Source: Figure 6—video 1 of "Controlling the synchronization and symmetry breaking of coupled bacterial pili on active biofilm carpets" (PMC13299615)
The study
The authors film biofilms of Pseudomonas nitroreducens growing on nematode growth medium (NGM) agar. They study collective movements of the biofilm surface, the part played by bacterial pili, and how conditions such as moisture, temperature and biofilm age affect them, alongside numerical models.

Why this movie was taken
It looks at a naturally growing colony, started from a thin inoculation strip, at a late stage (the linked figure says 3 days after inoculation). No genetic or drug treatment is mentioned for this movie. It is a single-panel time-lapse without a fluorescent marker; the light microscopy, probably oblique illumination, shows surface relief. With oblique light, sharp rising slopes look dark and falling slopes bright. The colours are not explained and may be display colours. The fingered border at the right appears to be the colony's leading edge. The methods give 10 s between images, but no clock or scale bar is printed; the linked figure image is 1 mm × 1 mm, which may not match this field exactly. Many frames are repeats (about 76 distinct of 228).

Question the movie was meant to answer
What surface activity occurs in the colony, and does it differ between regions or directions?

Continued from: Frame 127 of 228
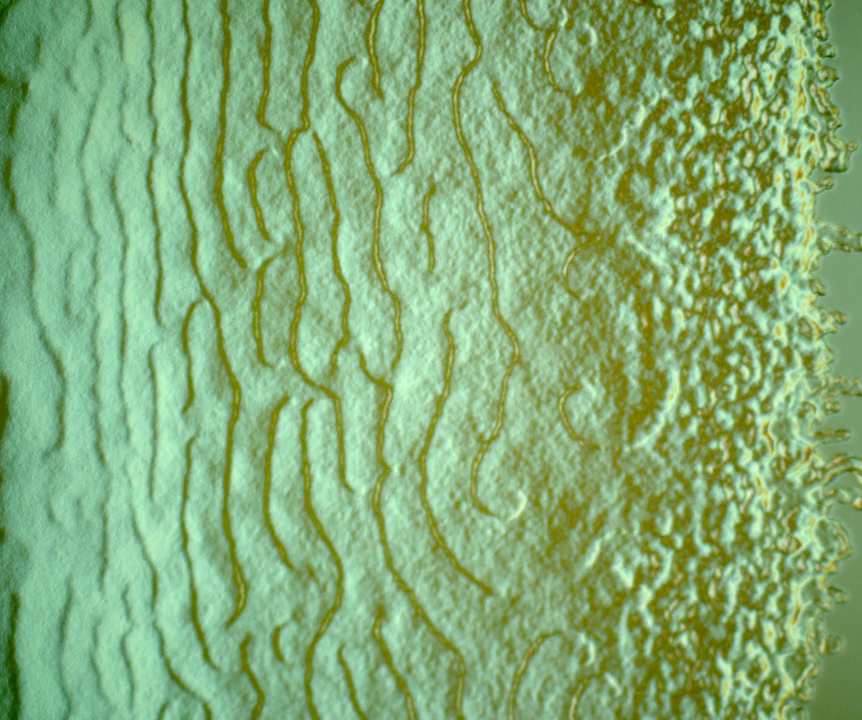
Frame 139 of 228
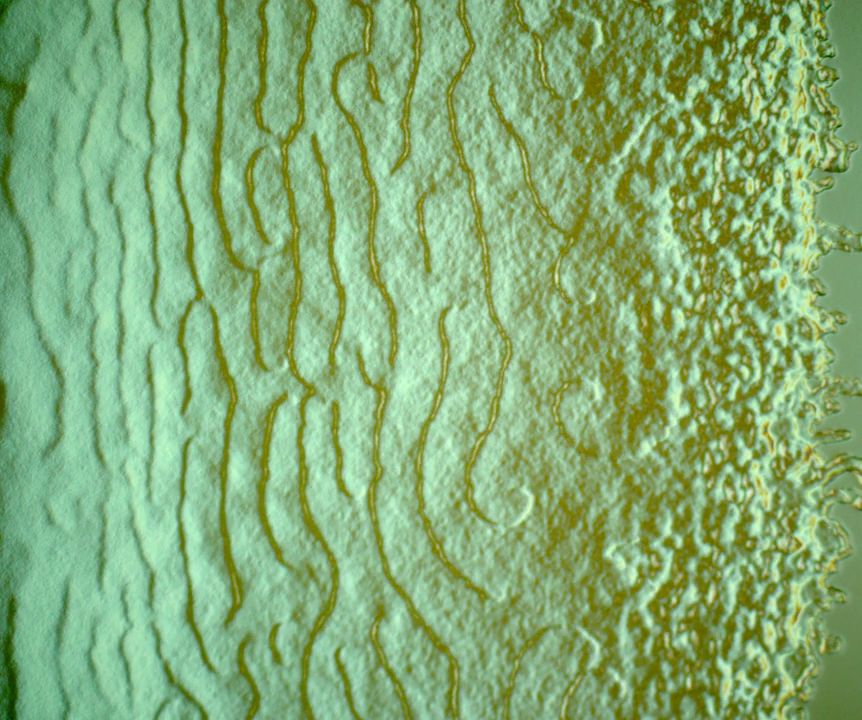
The middle zone has now also come back to its frame-1 arrangement, about 7.5 min later at 10 s per distinct image, slightly after the zone beside the rough belt. The deeper fronts have not. Cells therefore seem to fire more slowly the farther they lie from the margin.

Reconnection continues through the inward wave train: typically the curled end of one front advances into the next, captures one part of it and casts the remainder loose. In the upper middle zone a hook has arched into its neighbour and taken over its upper part, leaving a short free piece. Below, a long front has switched to the segment beneath it, cutting off the piece it previously fed. Deeper in, another hook has captured the upper part of an adjacent front, so even the slower inner waves still exchange partners.

Beside the rough belt, the front fused with the young crescent has moved inward while its cusp opened, and its lower tip now carries a small bright spot, possibly a new outward turn. The spiral's outward limb has lengthened. Farther out, the upper bright arc lengthened, but the one ahead of the second crescent broke up.

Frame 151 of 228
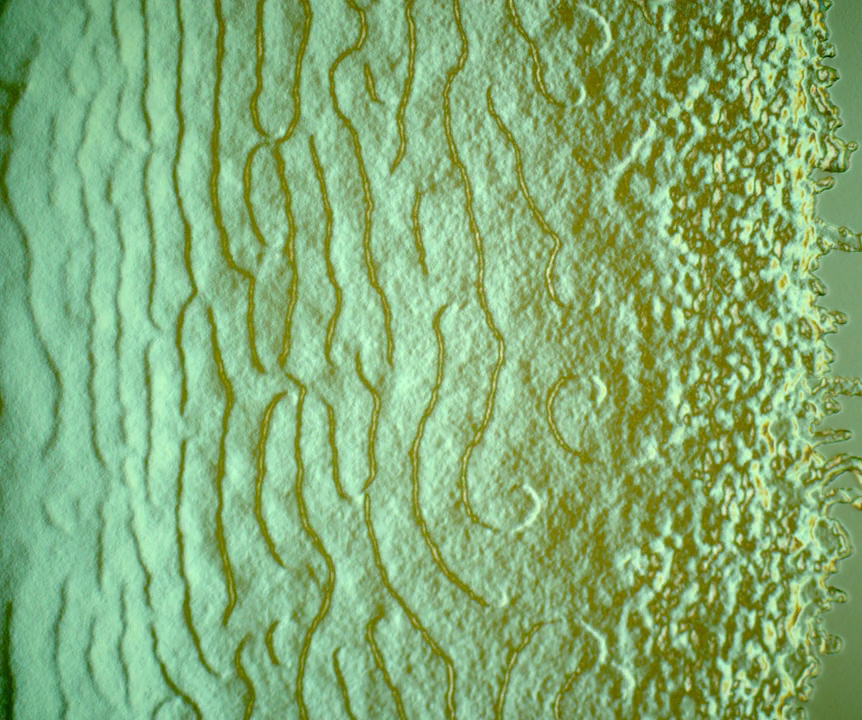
The free ends of fronts are cutting the waves that follow them, and bright spots there suggest how. In the middle zone, two free lower ends each carried a small outward-facing bright spot pressed against the next incoming front. One front was cut early in the interval and the other only at its end, both at these spots. Each severed upper piece now curves toward the free end, while its lower continuation has a new free tip. Cells at a free end probably relay activity sideways and then backward, so this small outward wave meets the next inward wave head-on and both cancel. Neither new join is clearly complete.

Beside the rough belt, the second crescent is now a convincing two-way source: its inward limb lengthened and advanced while a sharp bright limb faced the margin. Small bright arcs at other free tips suggest more outward turns beginning. The inward cusp above advanced farther than its flanks, again smoothing the front. The marginal fingers stayed still.

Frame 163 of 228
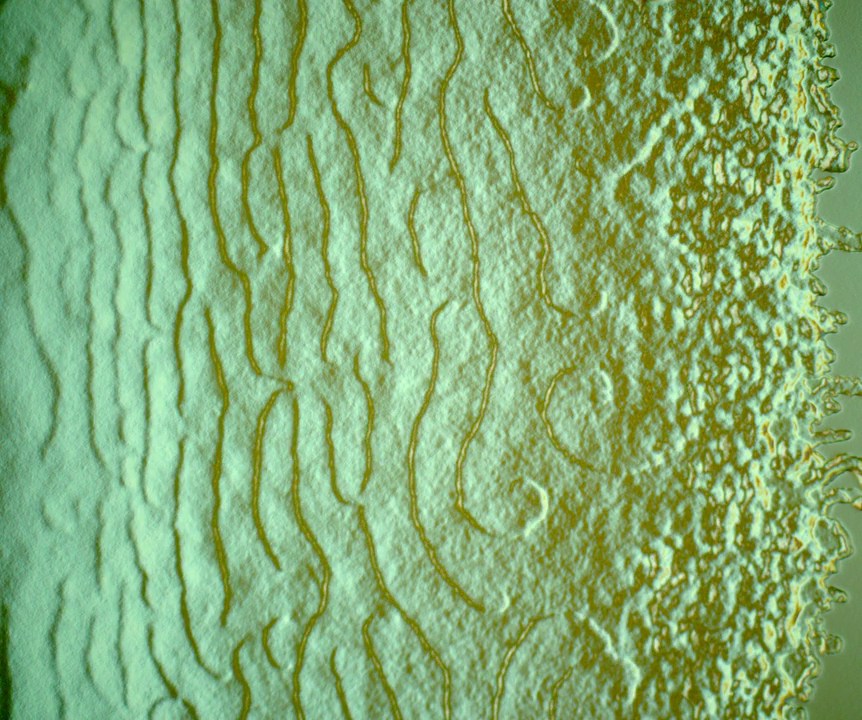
Two cut fronts in the middle zone have now reconnected. At both sites the free lower tip of the inner front extended a thin step to the cut front's lower continuation, leaving the upper piece with a free end. I had suggested that the upper pieces were curving toward those tips, so that reading now looks wrong. If the outward part of a tip cancels against the incoming wave, the lower continuation would be its natural new partner. At one site a lower hook also touches the join, probably the start of another exchange. Higher up, another hook has captured its inner neighbour and cut the outer front beside it.

Near the rough belt, the large spiral's bright limb moved outward and lengthened, and a small dark segment at its inner end may begin another inward turn. The second crescent widened, but its outward limb faded. The upper bright band strengthened again, repeating what it did up to frame 34 about 7 min earlier, so outward activity there returns once per cycle rather than decaying.

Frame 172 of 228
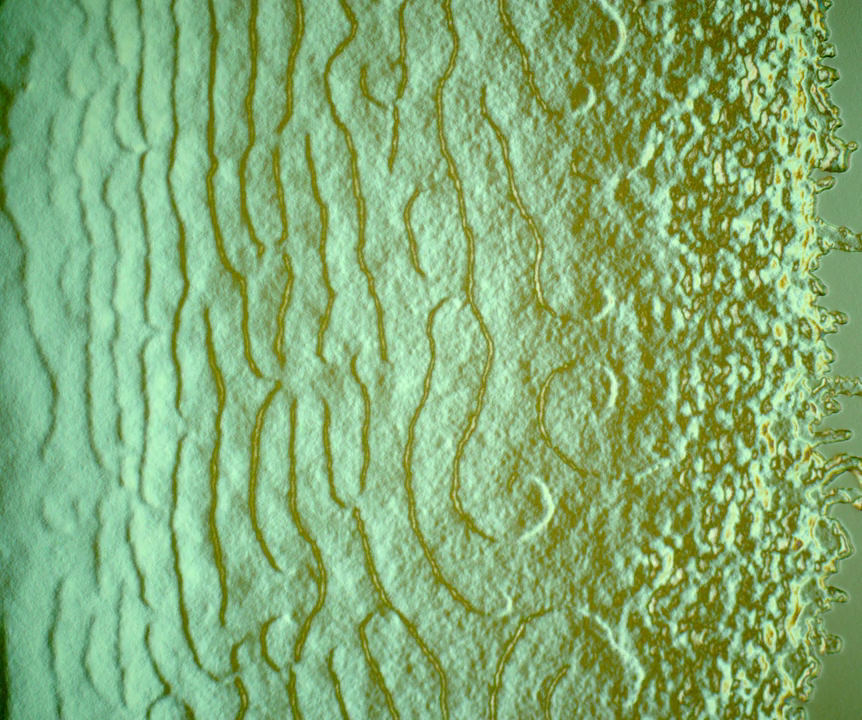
Cells at the free wave ends are cutting incoming fronts, now with the sequence in view. In the inner middle zone, a small outward-facing bright spot at a hook's tip pressed against the next inward front. By the end of the interval that front had parted there and the spot had nearly vanished, as expected if the two opposed waves cancelled. A second front near the lower border parted beside another hook's lower tip. Next to it, the following steps show: an inner front has joined a cut front's lower continuation, leaving the upper piece loose. This supports cancellation first, then reconnection.

The lower hook that touched an earlier join has now taken it over, so the previous partner has a free end.

Near the rough belt, the spiral's bright limb and the second crescent's outward limb advanced, and the latter strengthened. A young inward front lengthened inside the lowest loop. The upper bright band has shrunk again, as it did by frame 46, one cycle earlier, so each outward wave there passes and is then replaced by the next.

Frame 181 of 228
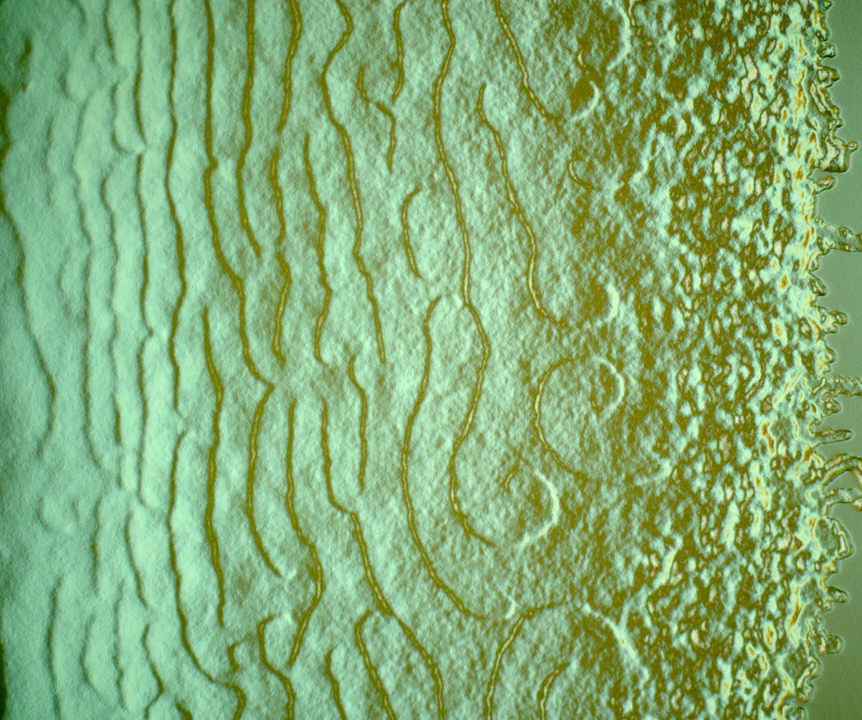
Reconnection followed the earlier cuts, though not at every site. Near the lower border, the inner hook's tip joined the parted front's lower continuation, leaving the upper piece loose. High in the middle zone, another hook captured its neighbour's lower part in the same way. This is the order expected if opposed waves cancel first and the freed ends then find new partners. However, the inner middle-zone front cut last time has rejoined its own lower part, so I was wrong to treat cancellation as necessarily leading to an exchange. Probably, whichever front reaches the recovered cells first closes the gap. Closer to the large spiral, a hook's small bright spot now presses against the next front, a likely next cut.

By the rough belt, the second crescent's inward and outward limbs have nearly met around its upper side, with a new dark front inside. Its cells are probably starting another turn, as in the large spiral, whose inner dark segment persists while its bright limb moved outward.

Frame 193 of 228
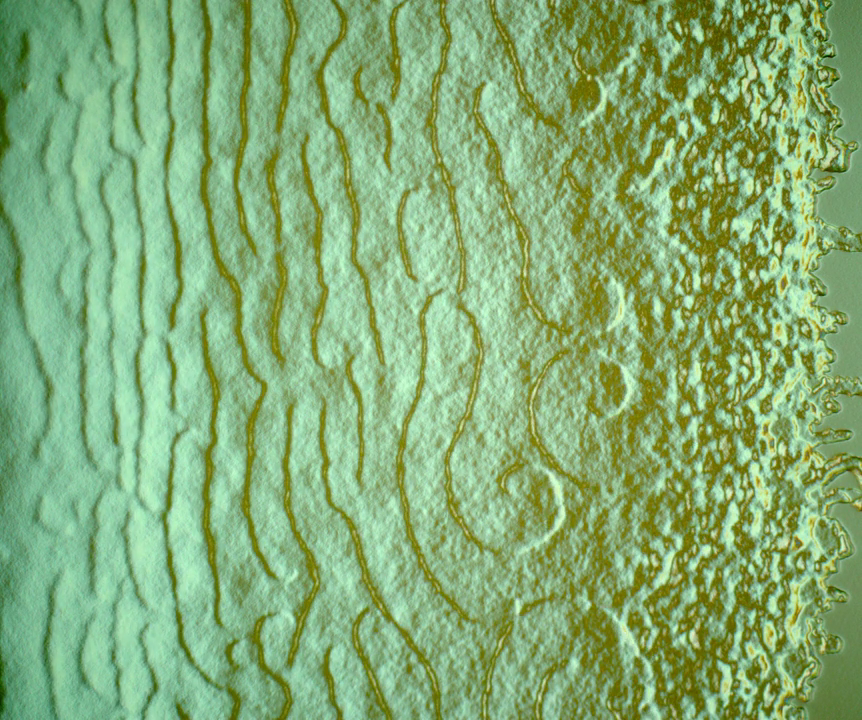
The free ends keep cutting waves as predicted. Near the large spiral, the hook's outward-facing bright spot stayed pressed against the next front until that front parted, leaving two free ends as the spot faded. This again fits head-on cancellation; no new partner has joined yet. A similar spot near the lower border now touches the lowest loop's inward limb, probably the next cut.

The large spiral is again a continuous curve: its inner dark segment curled over to join the outward bright limb. This repeats its arrangement around frame 70, about seven minutes earlier if distinct images are 10 s apart, so the period found from frame 1 holds at another stage of the turn. Inward of the middle zone, the fronts have only now come back to their arrangement at frame 46, after about eight minutes, so the cells there really do run slower.

The second crescent's limbs moved farther apart and their near-meeting opened, possibly by cancellation against the front above. The hook's join high in the middle zone also came apart, so that capture was temporary. Bright limbs elsewhere by the rough belt moved outward too.

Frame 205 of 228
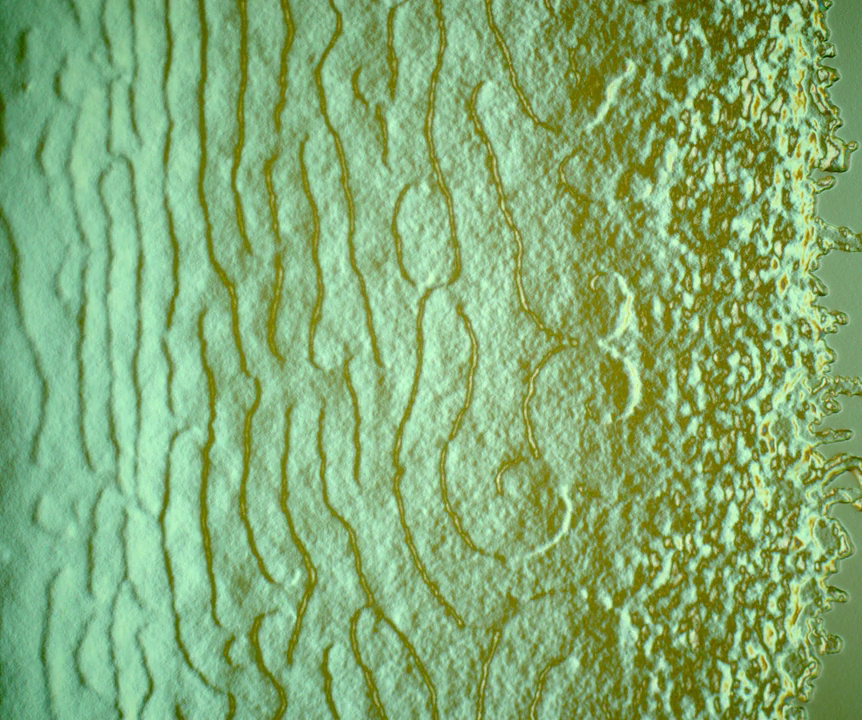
The large spiral has collided with its neighbour again, and the outcome repeats what happened around frame 79. Its bright outward limb pressed against the lower end of the second crescent's inward front; both then vanished at the contact within about two distinct images, leaving the limb with a free upper end. The inner dark arm now nearly reaches the cut inward front. A similar cut recurring about seven minutes later strengthens the case for a rotating source whose cells fire periodically, with head-on cancellation setting which front each turn joins.

The second crescent has also fused with the source above: their inward fronts meet at a sharp cusp, and their outward bright limbs have almost joined.

In the middle zone, the hook that cut its neighbour has captured the upper piece, leaving the lower one loose. Near the lower border, the lowest loop's inward limb has separated from its upper edge, as predicted, and its outward limb has faded among the disordered cells.

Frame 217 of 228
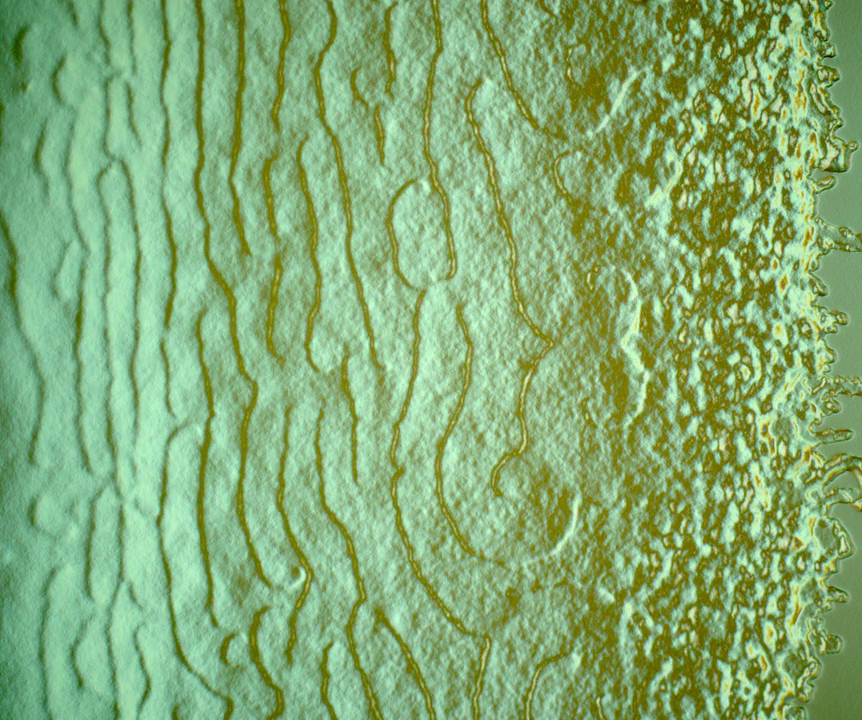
The large spiral and second crescent have again fused into shared waves. The spiral's inner arm joined the cut inward front, completing the repeat of the cut and reconnection seen around frame 79. Meanwhile, the crescent's outward limb joined the one above into a scalloped front moving toward the margin. Their inward cusp advanced several times as far as its flanks, again smoothing the wave. This supports a rotating source that meets its neighbour periodically.

Near the lower border, the lowest loop's freed inward limb joined the neighbouring front as the loop's upper edge faded: cancellation, then reconnection. A hook beside it captured its neighbour's upper part, leaving the lower part loose.

In the middle zone, the front passing the loop parted where the loop's bright tip had pressed against it. The loop's lower end now almost reaches the severed lower piece, its likely new partner. Deeper in, another hook's bright tip now touches the next front, a probable next cut.

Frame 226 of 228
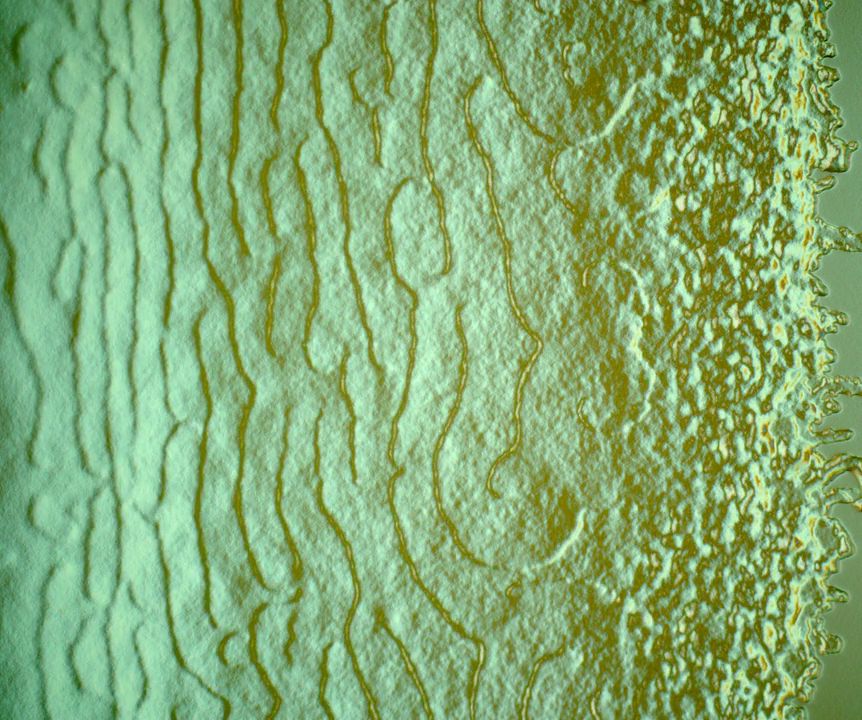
Cells at the free ends of fronts completed both predicted exchanges. In the middle zone, the loop's lower end joined the severed lower piece, so one inward front now carries both, while the outer front ends freely beside it. Deeper in, the front touched by the hook's bright tip parted and the spot vanished, again fitting head-on cancellation; the new join there is not clear yet.

Near the rough belt, the cycle seems to be starting again. The fused front's cusp advanced well beyond its flanks, the outward scalloped front moved on but thinned, and a small dark front appeared behind it, as after the earlier fusion. Above, a young crescent lengthened until it met the inward front and its bright outward arc.

The deepest fronts have only now come back to their arrangement near frame 34, after about 10.5 min, against about 7 min beside the belt. Activity therefore differs by region in rhythm as well as direction: rotating sources beside the belt pulse fastest, long inward waves slow and crowd as they enter cells with a longer period, and outward waves travel only a short way into the belt. Whether pili drive the movement remains untested here.

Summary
The three-day colony surface oscillates: each region rises and falls periodically, and neighbouring cells pass this activity on as steep travelling steps. The coupling is not visible; pili are a candidate. Assuming 10 s per distinct image, the movie spans about 12.5 min.

Fronts already filled the colony at the start and moved inward by frame 13 (0.7 min), while the marginal fingers stayed still. Beside the rough belt, spirals and loops sent fronts inward and toward the margin (frame 58, 3.2 min). Meeting fronts probably cancelled, then reconnected (frame 79, 4.3 min).

These events recur. The large spiral completed a turn in about 7 min (by frames 127–130), and its collision and fusion repeated on the same schedule (frames 205–217). Many partner exchanges are therefore steps in a cycle, not progressive rewiring.

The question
Surface waves occur, and they differ by region and direction. The clearest difference is the period: about 7 min beside the belt, 7.5 min in the middle, 8 min farther in and 10–11 min in the deepest zone. Inward fronts also slow to roughly a third of their outer speed and crowd together, so waves run from faster cells toward slower ones. Outward waves are short-lived. One met an inward front from the belt and disappeared (frames 106–118); others broke up there. The belt is not silent: patches in its inner part fire about every 6.5–7 min, but with poorly aligned timing. The outermost rim and fingers show no such rhythm.

The movie only partly answers why regions differ. Moisture, thickness and cell age were not measured, pili were not tested, and it covers under two outer cycles and little more than one deep cycle.

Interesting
1. A period gradient could itself set the wave direction. In vertebrate embryos, oscillating tissue whose clock slows along its length carries waves from the fast end to the slow end (PMC6769302). Here fronts seem to crowd slightly: about 0.2 more per line of travel after one outer cycle, close to what the mismatch predicts. Sure of the gradient, less of the crowding and cause. Test: film for hours, impose a local temperature change, and see whether waves turn.

2. Free ends and spiral centres stay nearly in place from cycle to cycle. They may be phase defects pinned by fixed differences in thickness or cell state, or simply slow-moving ones. Sure of the recurrence, unsure of pinning. Test: track phase for hours, then disturb one locally and see whether it returns.

3. Inward fronts look dark and outward ones bright, so the steep face keeps the same orientation relative to travel. Cells may rise abruptly and relax slowly, if that face leads. In the study's close-up movie, cells largely keep their places while a bright band passes, so the wave is passed on rather than carried by flowing cells. Sure of the polarity, unsure of the mechanism. Test: measure height while tracking single cells, and compare pilus mutants.

